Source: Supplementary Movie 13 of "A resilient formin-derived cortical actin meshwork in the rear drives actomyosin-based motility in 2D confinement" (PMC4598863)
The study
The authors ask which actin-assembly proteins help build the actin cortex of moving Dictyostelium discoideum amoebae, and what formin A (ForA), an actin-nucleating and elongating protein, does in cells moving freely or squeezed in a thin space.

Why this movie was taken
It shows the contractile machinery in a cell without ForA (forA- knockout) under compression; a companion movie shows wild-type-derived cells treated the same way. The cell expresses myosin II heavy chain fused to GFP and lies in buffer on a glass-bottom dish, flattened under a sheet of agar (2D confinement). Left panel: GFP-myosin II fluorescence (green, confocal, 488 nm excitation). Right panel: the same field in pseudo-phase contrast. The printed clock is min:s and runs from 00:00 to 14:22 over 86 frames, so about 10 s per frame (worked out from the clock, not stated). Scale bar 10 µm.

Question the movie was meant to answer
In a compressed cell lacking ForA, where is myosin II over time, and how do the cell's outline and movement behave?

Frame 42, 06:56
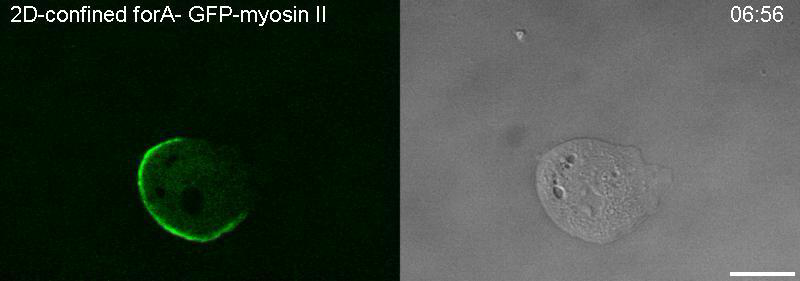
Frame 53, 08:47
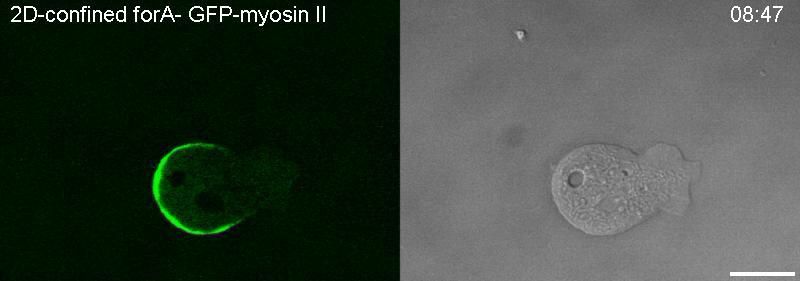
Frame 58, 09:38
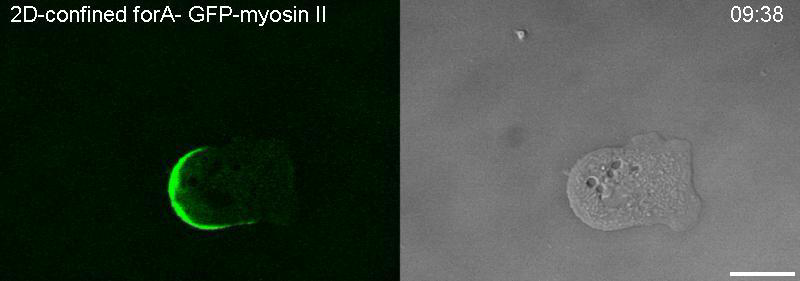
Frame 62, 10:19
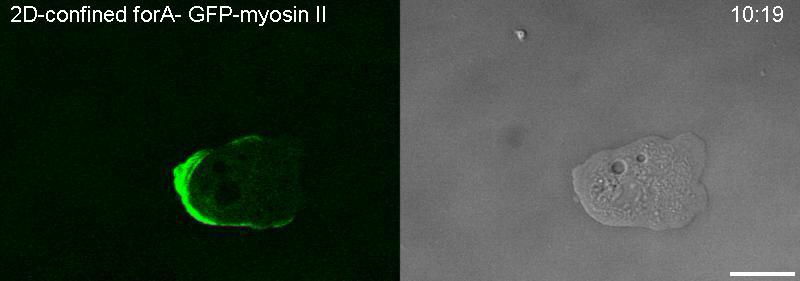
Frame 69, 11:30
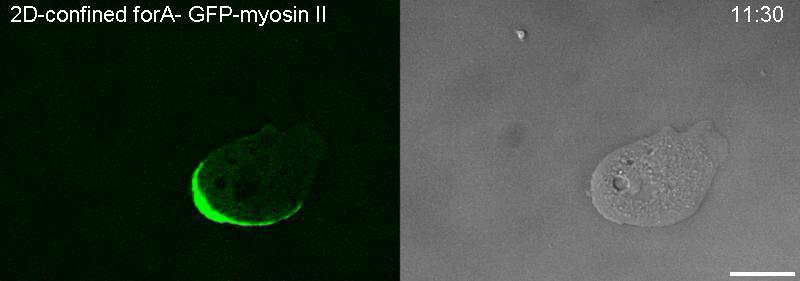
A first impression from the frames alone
A notch in the rear myosin cup appears before tearing resumes and roughly divides the next two bleb sites. Seen: from 08:57 to 09:38 the cup is no longer one even arc. A small kink or abrupt step in thickness separates a thick pole segment from a thinner segment toward one flank. The 09:48 bleb then lifts mainly over the thick side, and the 10:39 bleb mainly over the thin side. A similar step stands between two wedges at 12:41-13:01, and the 13:11 bleb spans it. The notes record the cup thickening and the late indentation, but not this early notch. Inference: a seam between two cortical domains may predict where the membrane detaches, or limit how far detachment spreads, up to about 50 s before any bleb. Order alone does not prove cause.

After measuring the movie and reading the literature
Old dent in rear myosin, not bleb predictor
A dent really interrupts the band of motor protein at the back of this one squeezed amoeba, and one later blister stops at it, but a thin spot had been there for about three minutes, two later blisters crossed such dents, and a normal cell shows similar dents.

What cannot be tested comes first. Whether a notch in the myosin band sets where the membrane tears needs many forA- cells, actin and membrane markers and a way to cut the cortex. Here there is one cell with nine measured blebs. The tests that could be run did not support the idea, with little power.

The notch is real. In frames 53-58 (6 of 6) the rear myosin band narrows to about 3 pixels between a thick pole segment (about 10) and a flank segment (7-8), at a fixed angle. It is not due to saturation, and it is visible in the printed Fig. 7b still.

It did not first appear at 08:57. A trough stands near the same place in 21 of 21 frames from 38 to 58, and was at least as deep around frames 41-46 as at 54-56, though it did deepen again at 53-56 after a shallower spell. It stood for about three minutes, mostly without a large bleb. Streaks from both flanks converge on it. That it is one structure, and why patches converge, is inference.

Does it decide where blebs end? Bleb 59 stops 2 degrees from it. Bleb 64 lies mainly on the thin side but crosses it by 39 degrees. The deep notch of frames 71-78 is the strip between two resealing blebs, and bleb 79 lifts straight across it. So 1 of these 3 blebs respects a strong central notch. Over all blebs, edges lie somewhat nearer strong notches than chance, but not significantly at any of four thresholds (p 0.16-0.85). Notches were present in 6 of 16 pre-bleb frames and 31 of 45 quiet ones, the opposite of a warning sign, though neighbouring frames are not independent. The single wild-type cell shows notches at least as often, at every threshold tried. A simpler rule, that blebs lift over most myosin, is not established here either (p=0.07).

The source reports rear blebs where myosin is highest and prints the notch unmarked. The nearest later paper, PMC9037949, found actin gaps at bleb start sites and myosin clusters at or beside blebs in compressed Dictyostelium, at the cell front. Only one rear bleb edge meeting one strong persistent myosin dip is left as new.

I conclude that the notch is ordinary unevenness of the myosin cup in this cell, and that its match with bleb 59 is more likely chance than a barrier.

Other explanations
(1) A seam that stops detachment locally. For: 1 of 3 blebs with a central strong notch (59) has an edge on it (2 deg); bleb 70 has an edge 2 deg from a weak notch; at the higher thresholds the mean distance is smaller than chance (11.8 vs 16.3 deg; 16.6 vs 25.7 deg). Against: blebs 64 and 79 (2 of those 3) cross; distances are not significantly below chance at any threshold (p=0.85, 0.41, 0.21, 0.16; n=9, 7, 5, 5). A two-edge test gave 49 deg against 36 by chance, but is biased because outer edges fall at the cup's end. About 15%, for bleb 59 only.
(2) A seam that foretells when tearing starts. For: contrast rises in 53-56. Against: trough present about 3 min without a large bleb; notches in 6 of 16 pre-bleb frames against 31 of 45 quiet frames (Fisher p=0.04 in the opposite direction, but neighbouring frames are not independent). About 3%.
(3) Codec, saturation or display artefact. Against: printed still and stable angle while the rear moves about 11 px. About 2%.
(4) Blebs start over most myosin. Mean myosin under the bleb exceeds the cup mean in 9 of 9 blebs, but randomly placed blebs of equal width also do so on average (1.32 against 1.15, p=0.07), and blebs 59 and 64 are below their random means. Not shown here. Can coexist with the others.

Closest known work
PMC4598863 (source, opened): same cell and blebs, notch visible in a still; bleb edges not analysed.
PMC9037949 (nearest, opened): compressed Dictyostelium under agarose; F-actin gaps present before detachment at bleb start sites; non-uniform cortical myosin II, with a cluster near 78% of blebs, about 72% of these at or next to the bleb. Same: pre-existing cortical unevenness linked to bleb site. Differs: front blebs of chemotaxing wild-type cells, and an actin gap at the start point rather than a myosin dip at a rear bleb's edge.
PMC5532237 (opened): cell outline predicts bleb sites; cites forA- rear blebs as an exception.
PMC12849310 (abstract opening only): retrograde cortical flow of actin and myosin II in detached Dictyostelium; no bleb result seen there.
Left as new: only one rear bleb edge (1 of 9 blebs) coinciding with one strong, persistent myosin notch in one forA- cell.

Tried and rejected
Two-edge distance test: biased, replaced by a nearest-edge test at four thresholds; neither showed association. First bleb finder by frame-to-frame outgrowth found the visible large blebs but split them because the rear retracts meanwhile; replaced by outline-to-scar distance. Limits of blebs 15 and 70 are soft. Mean-myosin-under-bleb count (9 of 9) looked strong until compared with random placement (p=0.07), so it is not used as support. No repeated frames found (frame differences 2.7-4.2). Actin and membrane-linker involvement cannot be tested: no marker.

